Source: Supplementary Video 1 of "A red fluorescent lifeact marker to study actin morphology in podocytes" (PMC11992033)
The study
The authors made a mouse line in which Cre recombinase switches on Lifeact.mScarlet-I, a red fluorescent probe that binds filamentous actin. They test it in podocytes, the epithelial cells on the outside of the capillaries of the kidney's filtering unit (the glomerulus), in living mice, kidney slices and fixed tissue.

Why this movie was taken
It is part of the intravital test of the probe. The left kidney of an anaesthetised 4-week-old mouse (podocin-Cre, Lifeact.mScarlet-I) was exteriorised, held under a coverslip and imaged by multiphoton microscopy (940 nm, 25x water objective). Magenta: Lifeact.mScarlet-I. Green: FITC-coupled 70 kDa dextran injected through a carotid catheter to label circulating blood. A grey-white signal is also visible; the paper does not explain it. Single panel. The movie is a z-stack, so successive frames are different depths, not a time course; the methods give 2 µm steps. No clock is printed; the scale bar is unlabelled (probably 25 µm, as in the related figure).

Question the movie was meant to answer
In the living kidney, where is the Lifeact signal relative to the blood-filled capillaries, and how is it distributed across the glomerulus?

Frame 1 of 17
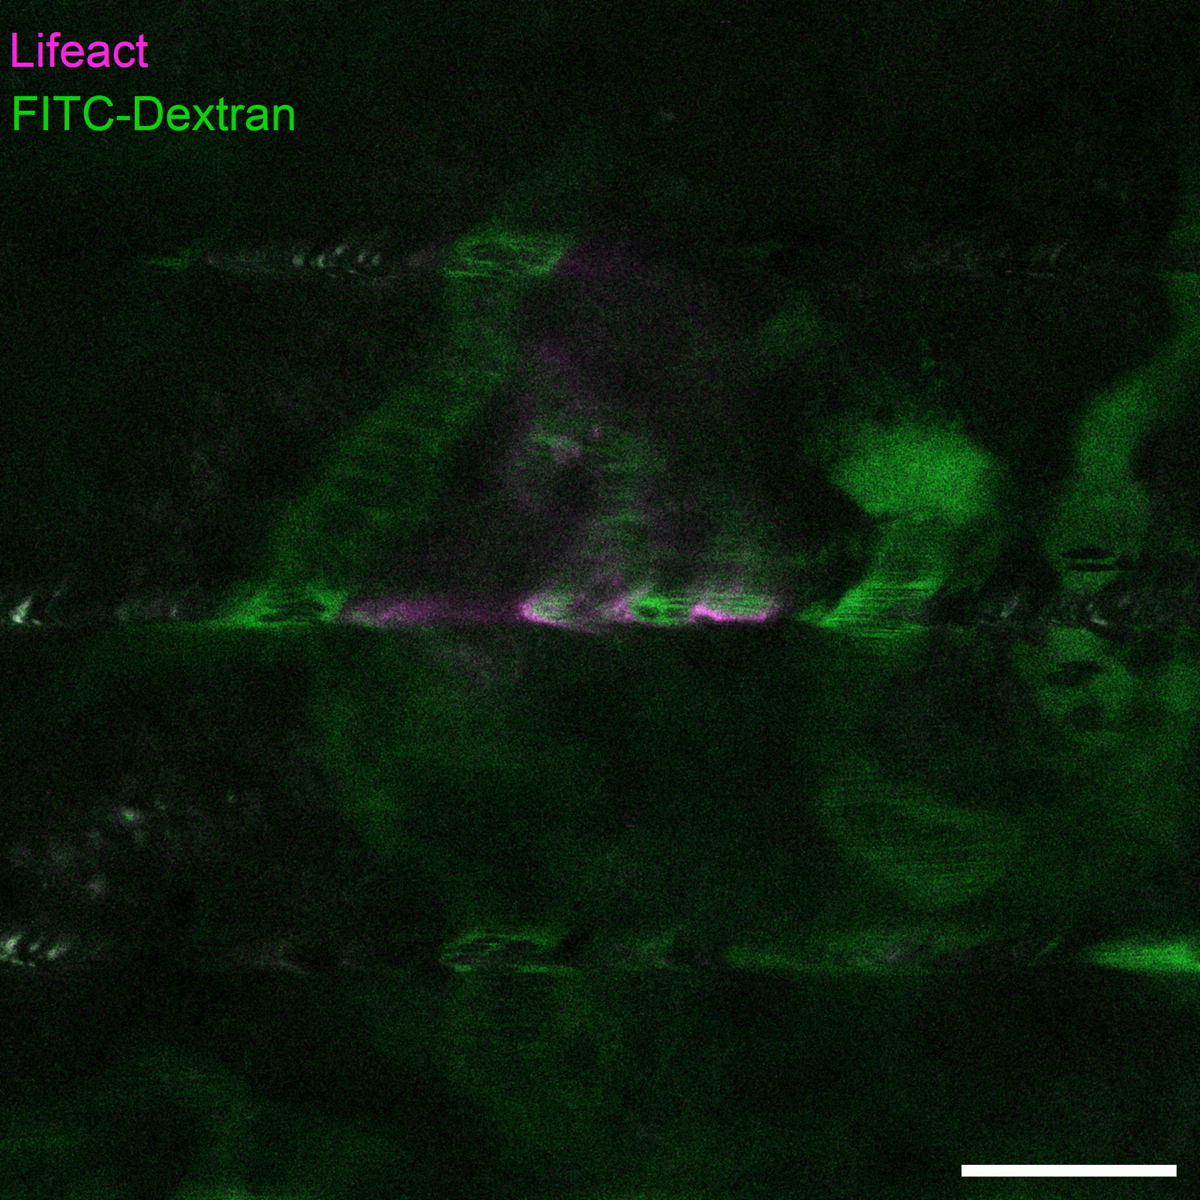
A glomerulus filters blood through three layers: fenestrated capillary endothelium, basement membrane, and podocytes, whose actin-supported foot processes wrap the capillaries from outside and are joined by slit diaphragms. Podocin-Cre should restrict Lifeact.mScarlet-I to podocytes, so its signal reports where their filamentous actin lies. The 70 kDa dextran is largely held back by this barrier and marks plasma. Stepping through depth, the stack asks whether podocyte actin follows the capillary walls throughout the tuft.

At this first level the optical section probably just grazes the glomerulus: its capillaries give only faint, hazy dextran and Lifeact signal. Around it, wider dextran-filled vessels, probably peritubular capillaries, run between dark areas that are likely unlabelled tubules. Dark gaps and streaks inside some vessels fit red cells excluding dextran as they pass, so the kidney is probably perfused.

In one narrow band, Lifeact sharpens into bright rims cupping dextran-filled loops, already placing podocyte actin outside the blood space. Similar bands cross the whole field, so breathing probably shifted the kidney during the scan and briefly brought another depth into focus; the band's flat edge is not anatomy. The larger vessels lack such Lifeact rims, as expected for a podocyte-restricted probe.

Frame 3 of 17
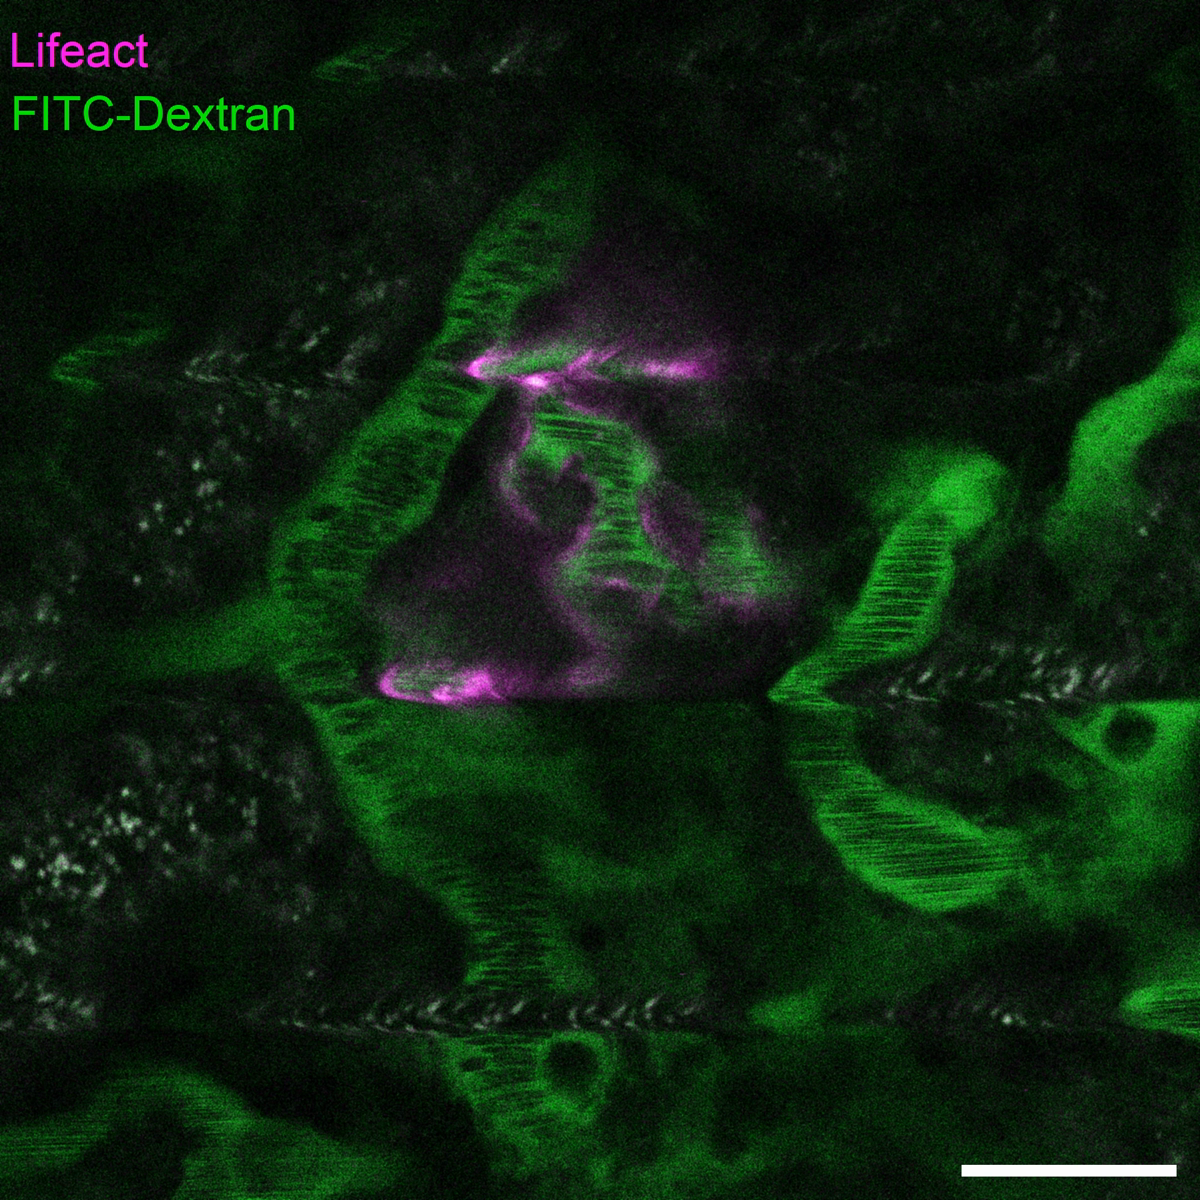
About 4 µm deeper, the section enters the tuft, and podocyte actin now follows a recognisable capillary loop. Lifeact forms thin, fairly continuous lines along the outer border of a winding dextran-filled lumen, the position expected for foot processes on the basement membrane, though single foot processes are too fine to resolve here. This supports the first note without relying on the motion band.

Lifeact also borders rounded, dextran-free pockets beside the loop. These could be podocyte cell bodies with cortical actin, or mesangium or urinary space enclosed by podocyte-covered walls; one section cannot decide.

Dark stripes cross the dextran in both the loop and the surrounding vessels, fitting red cells moving during the line scan, so the tuft itself is probably perfused. A dark gap, probably Bowman's space and capsule, separates it from the neighbouring vessel, which still lacks Lifeact rims. Grey-white granules in nearby tubules are probably autofluorescent lysosomes.

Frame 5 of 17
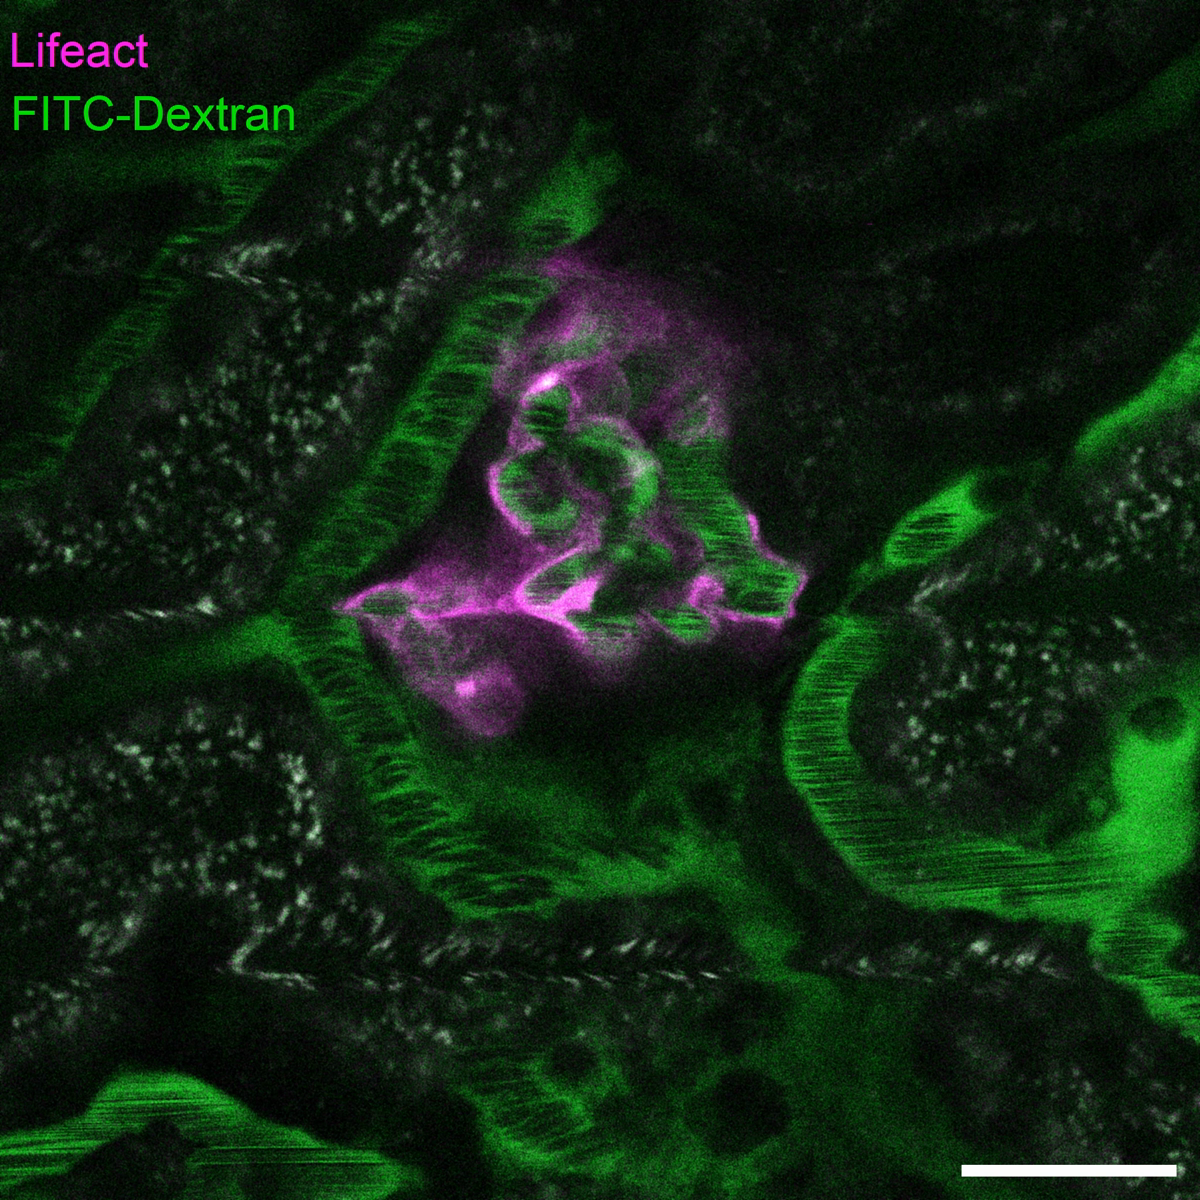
About 4 µm deeper, the section cuts through more of the tuft, and podocyte actin now outlines several neighbouring capillary loops. Lifeact runs along the side of each dextran-filled lumen that faces the dark, probably urinary, space, and is weaker or absent along many inward-facing borders. That asymmetry fits podocytes covering the outer capillary wall but not the side attached to the mesangium.

One pocket from the last note can now be read better: dextran curves around its dark core while Lifeact stays outside the dextran, so the core is more likely mesangium or an endothelial cell than a podocyte body.

Lifeact is not uniform. A bright wedge fills the angle between two loops, and a rounded, hazy patch with a bright spot lies at the tuft edge. These may be podocyte bodies or thick processes, or walls grazed by the section; motion blurs the wedge region. The surrounding vessels still lack Lifeact.

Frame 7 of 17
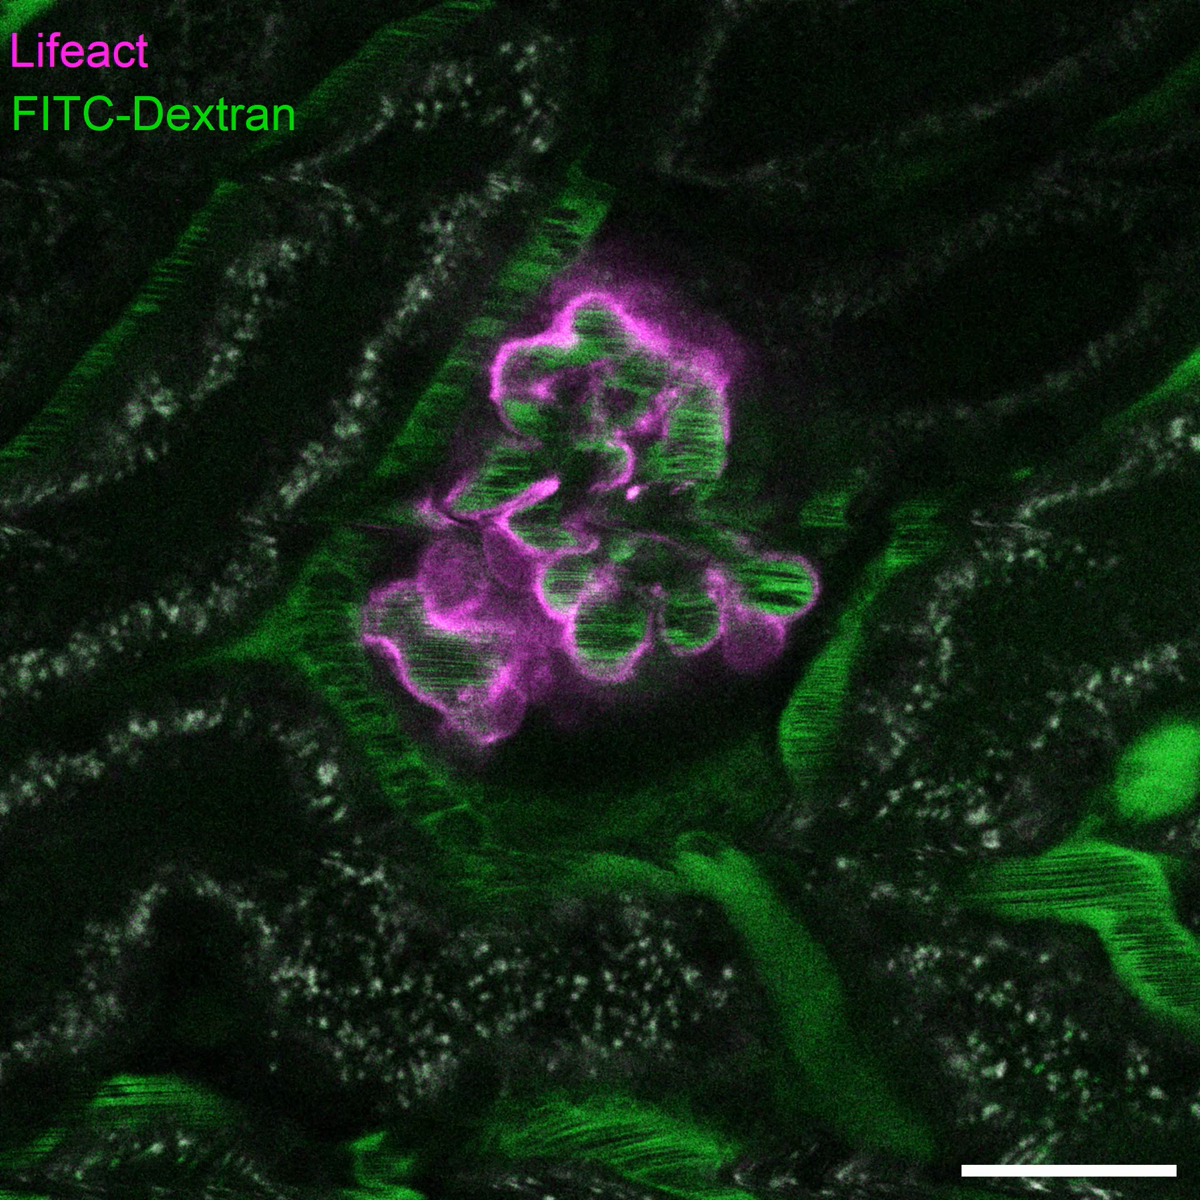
At about 4 µm deeper, the section cuts many capillaries crosswise, and podocyte actin now forms a nearly continuous scalloped coat around the outside of the tuft. Lifeact rims each rounded, dextran-filled loop on its urinary side and dips into the clefts between loops, while borders facing the shared core are mostly weaker. This strengthens the reading that podocytes cover the filtering wall but not the mesangial attachment.

The hazy patch at the tuft edge has opened into a dextran-filled loop with a Lifeact rim, so the earlier section had largely grazed its wall. Smooth, dimmer Lifeact domes sit outside the loops, in the urinary space. They contain no visible dextran and are probably podocyte cell bodies, with actin more concentrated along the capillary wall.

Bowman's space stays dark beside the bright loops, consistent with a barrier retaining most dextran. The apparent split across the tuft lies along a motion seam, so it may not separate true lobules.

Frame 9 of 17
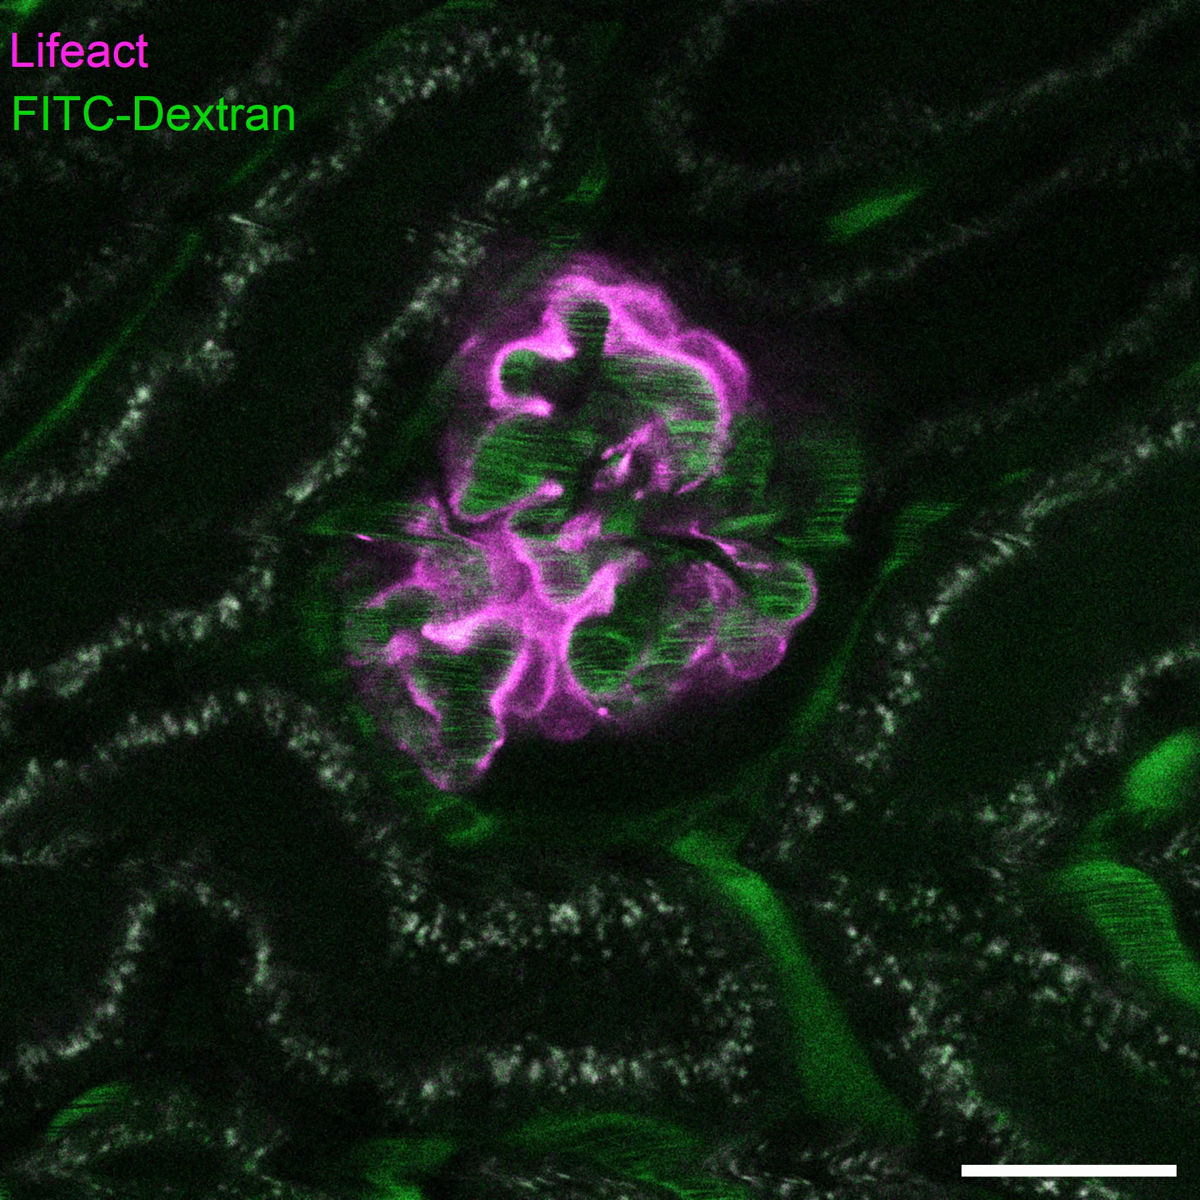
About 4 µm deeper, podocyte actin becomes more than a thin coat, filling many spaces between capillaries. Lifeact forms a thick, branching wedge among the lower loops, probably where podocyte bodies and major processes share a narrow urinary cleft; one of the dim domes from the last note now lies within it, still with little dextran. Along the upper edge, dimmer domes with brighter outlines lie outside the main rim and lack dextran, fitting cell bodies with cortical actin.

Two other domes, on opposite sides of the lower tuft, held no more dextran than the urinary space at the last level. Hazy dextran now appears in their place, leaving a dextran-poor, outlined cap on one of them. The section is probably passing out of these podocyte bodies into the capillaries they sit on, grazing the walls between.

Upper capillaries that looked separate now join into broader lumens. Lifeact follows their outer curves but stops where small loops meet the dark core, again fitting mesangial attachment. An irregular Lifeact cluster inside the tuft may be podocytes in a deep infold.

Beside the tuft, dextran-filled segments without Lifeact rims lie inside the dark gap that separates it from the nearest peritubular vessel. They could be tuft capillaries whose podocytes carry little reporter, or an arteriole near the vascular pole.

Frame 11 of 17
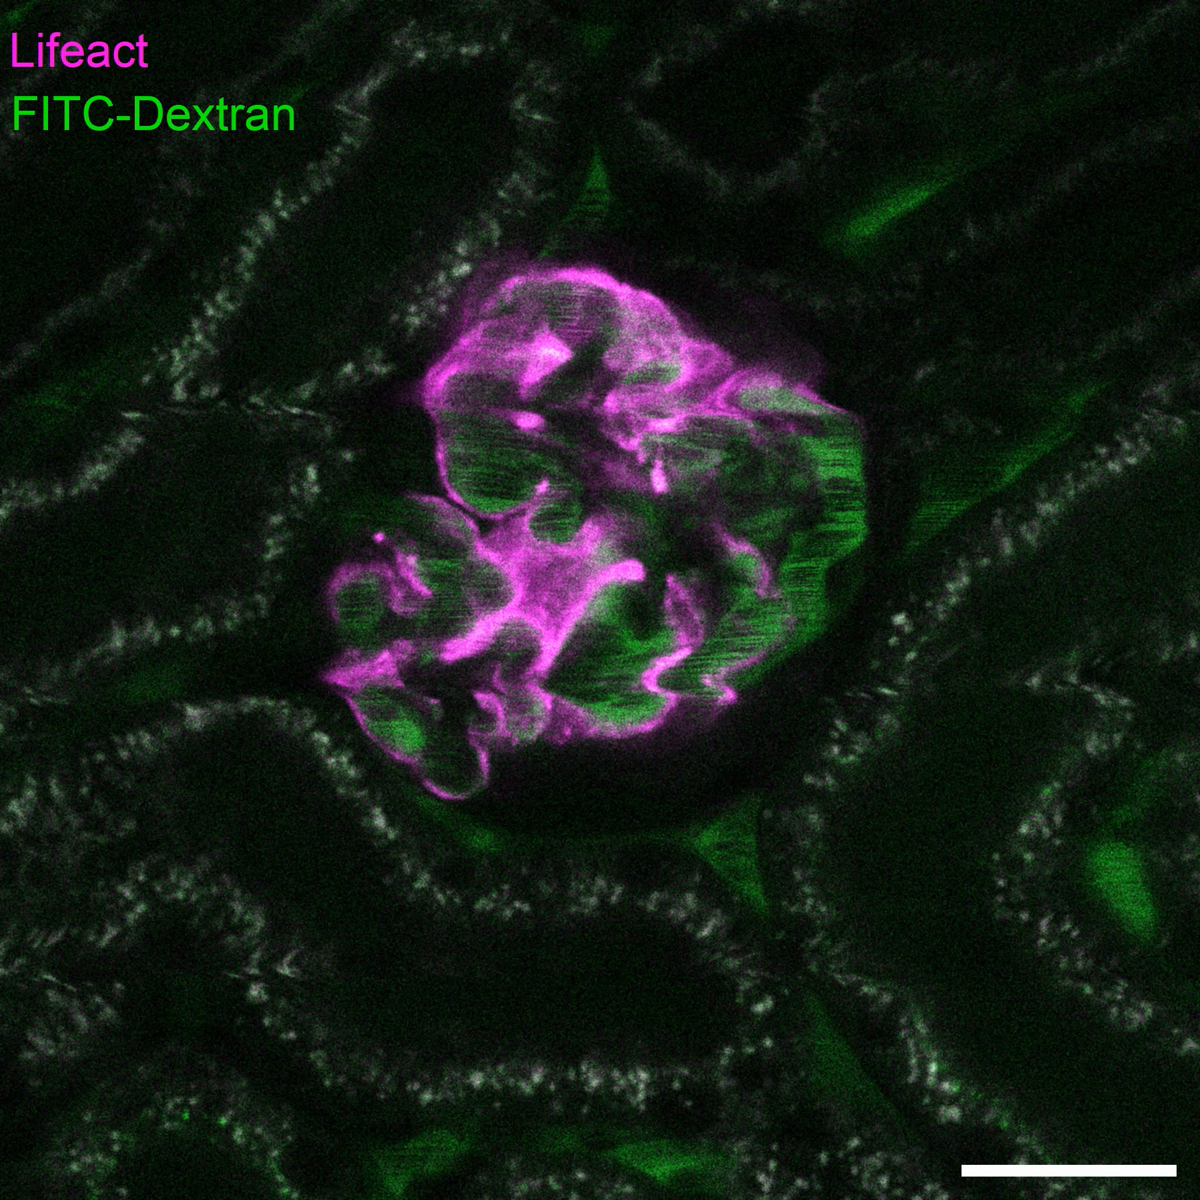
About 4 µm deeper, the section reaches wider blood channels on one flank of the tuft, where the podocyte coat is less complete. The dextran-filled segments that lay beside the tuft now join its capillary lumens, so they belong to the tuft's own circulation. Their outer border has only a thin or absent Lifeact line, although most of the remaining tuft edge is strongly outlined. This may be an arteriole opening into the tuft at the vascular pole, where podocytes give way to arteriolar wall, but a capillary whose podocytes carry little reporter would look similar.

Elsewhere the coat holds, with thin Lifeact rims around the small loops on the opposite side. The central wedge has broadened into a star-shaped, dextran-poor region with a dimmer interior and arms tapering between capillaries. This strengthens the reading of podocyte bodies and major processes sharing a cleft. The upper edge has lost its clear domes, and Lifeact now overlies hazy dextran, probably because the section grazes curved capillary walls, with motion also displacing this part.

